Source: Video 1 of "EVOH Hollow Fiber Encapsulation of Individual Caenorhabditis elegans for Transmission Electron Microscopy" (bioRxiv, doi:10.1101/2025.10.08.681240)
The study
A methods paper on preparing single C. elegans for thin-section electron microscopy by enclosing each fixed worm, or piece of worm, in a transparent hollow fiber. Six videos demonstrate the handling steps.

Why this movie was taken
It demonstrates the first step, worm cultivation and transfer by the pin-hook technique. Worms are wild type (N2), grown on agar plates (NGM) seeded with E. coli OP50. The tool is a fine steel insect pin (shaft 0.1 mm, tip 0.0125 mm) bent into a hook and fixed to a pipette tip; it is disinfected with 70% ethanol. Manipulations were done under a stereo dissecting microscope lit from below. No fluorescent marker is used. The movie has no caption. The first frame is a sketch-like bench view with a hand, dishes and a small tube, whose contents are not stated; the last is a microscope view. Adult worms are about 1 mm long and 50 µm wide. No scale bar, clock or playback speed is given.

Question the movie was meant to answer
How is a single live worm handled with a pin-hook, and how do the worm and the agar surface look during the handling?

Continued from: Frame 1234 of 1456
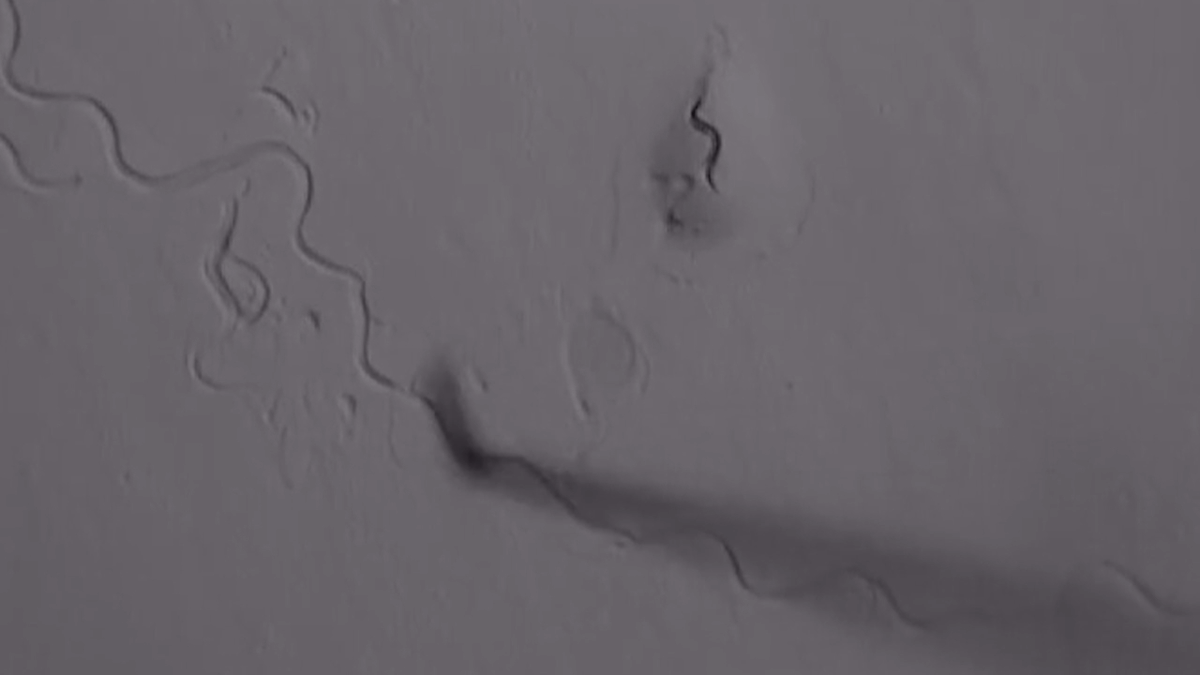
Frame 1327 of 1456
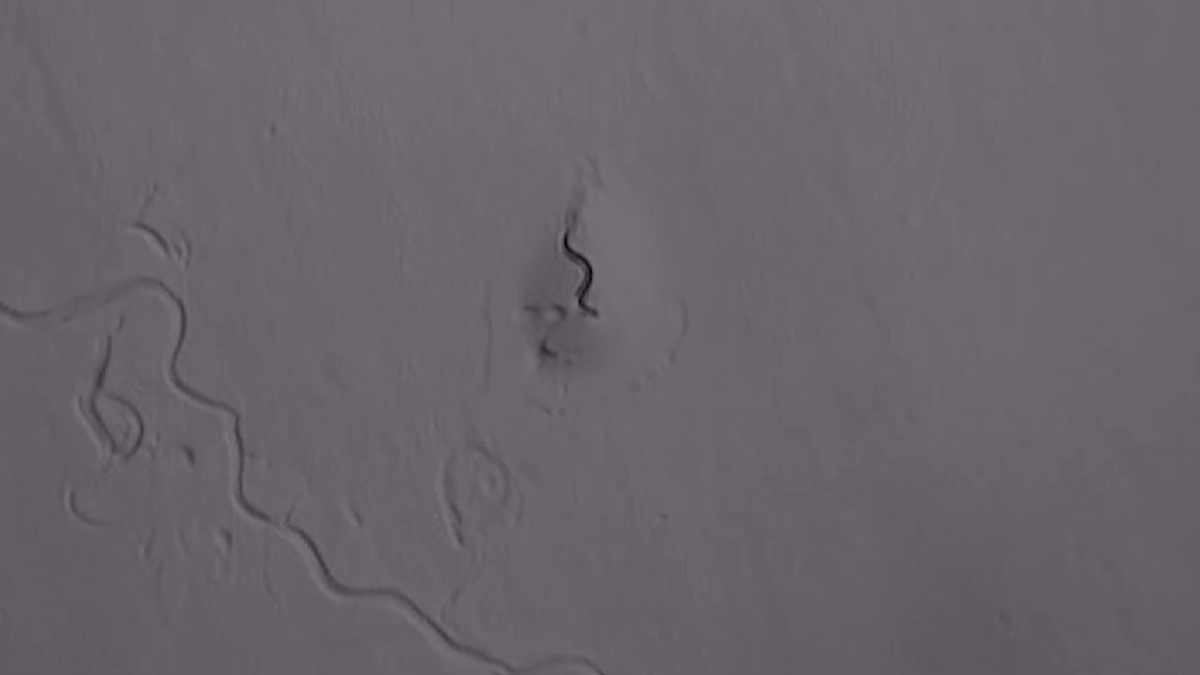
The small worm, probably a larva, is alive on the fresh agar: it changes its bends after the hook has left, so the steel cannot be moving it. Its body first bows so that the end nearest the smudge curves toward it, then that end straightens and finally turns outward, while the smudge beside it keeps its shape. Alternating contraction of dorsal and ventral body-wall muscle probably drives these bends, so this motor activity has survived the second pick.

The worm has barely advanced, however, and no new groove leads away. The carried material may hold it, or it may be lingering over OP50; in other work, serotonin promotes such dwelling on food. Mild injury or simply too short a view could also explain it. The moving end could be a searching head, but neither head nor pharynx can be made out.

The plate slides beneath the view, carrying worm and marks together. The older groove and the hook's oval print persist, as expected if the pressed gel recovers slowly.

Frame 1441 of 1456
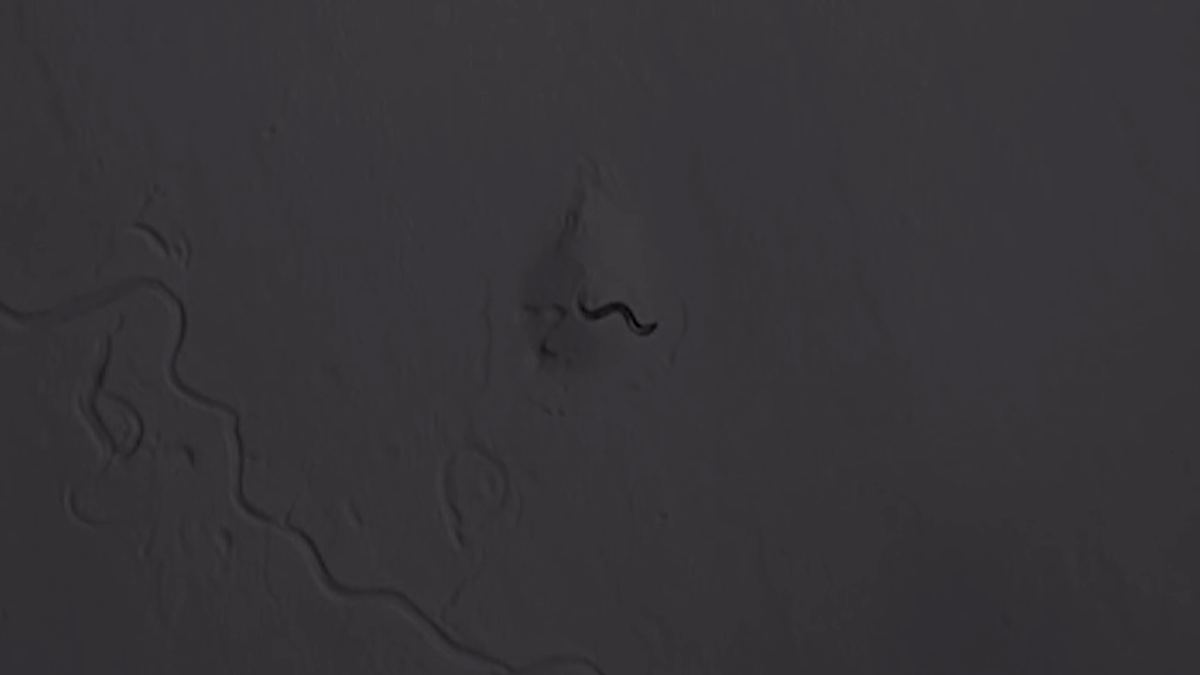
The small worm, probably a larva, now crawls out of its landing mark, so the second transfer also ends with an animal that can coordinate its whole body. Its lower end leads, turning sharply beside the smudge and then swinging from side to side, while the opposite end withdraws along the same curve. The worm covers about two-thirds of a body length. The turn stays nearly fixed on the agar as the body slides through it, so the muscle waves are producing thrust with little slip.

The worm is probably moving head first: its leading quarter or so is paler than the rest and ends at the dark intestine, as expected of the clear pharynx, which takes up much more of a young larva than of an adult, and the trailing end runs to a fine point. This weakens the earlier ideas that carried material held the worm or that injury limited it; a pause after handling or brief dwelling fits better. Its new trail is very faint beside the older groove, probably because a smaller body is pressed less forcefully into the gel. The closing fade hides any further travel, and subtle damage cannot be excluded.

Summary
*C. elegans* crawls by alternating dorsal and ventral muscle contraction against a pressurised body, while a water film holds it on agar. Lifting must overcome that film; landing restores its grip.

The pin was sterilised in ethanol, leaving the tube before frame 427. At 457 a probable adult lay looped at the hook; the hook backed off, the loop sprang open, and a second approach lifted the worm draped over the steel (by 604). It bent its free end while still on the hook, and by 817 it was free on the fresh plate and crawling with little slip. A pale, pharynx-like stretch at its trailing end suggests it was reversing.

From 853 the hook approached a worm a little over a quarter as long, probably a young larva. The first pick and several light touches failed; a last approach probably lifted it (by 1003). It was out of view until its landing (by 1234). It changed its bends with little progress by 1327, then crawled out of its landing mark, probably head first, by 1441. Both worms thus kept coordinated movement. The frames give no reliable real-time scale, and edits hide some intervals.

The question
The movie answers this partly. Handling is clear in outline: the pin is sterilised (145–427), slid under the worm, raised with the body draped over it (457–604), held while the plates swivel, then lowered until the agar takes the worm back (by 817 and 1234). The smaller worm's failed and repeated picks are also shown (853–1003); its lift is inferred from a thin end projecting beside the hook and from the landing of a worm of the same length.

Both worms bend without obvious kinks or leaks and later crawl (817–853, 1327–1441). The agar gains ridges on both plates, smooth patches and an oval print, with no obvious deep tear. Small punctures, shallow tears, drying in air and longer-term survival cannot be judged.

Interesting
1. The adult probably backed away soon after release, whereas the small worm first bent in place (1327) and then left head first (1441). This could reflect where each was touched, recovery from handling, dwelling on carried food, or size. Confidence is low, with one worm each and edited footage, and the adult's head is identified only by its pale stretch. Score direction and time to first crawl in many staged larvae and adults, with and without OP50, including touch-insensitive *mec-4* mutants.

2. The older groove (1069–1441) has waves about 1.2 to 1.6 times the small worm's length, so a larger worm, probably the transferred adult, made it. Trails may record body size and gait. I am fairly confident about the size, less about the maker, because a second short trail lies nearby. Film staged worms continuously and compare groove wavelength and depth with body length and width.

3. A dark smudge spread from the hook and surrounded the small worm at landing (1234). It could be water, pressed gel or old-plate bacteria, which would bypass the sterilised pin. The mark is clear; its content is uncertain. Pick from lawns of fluorescent OP50, then image and culture the landing site.

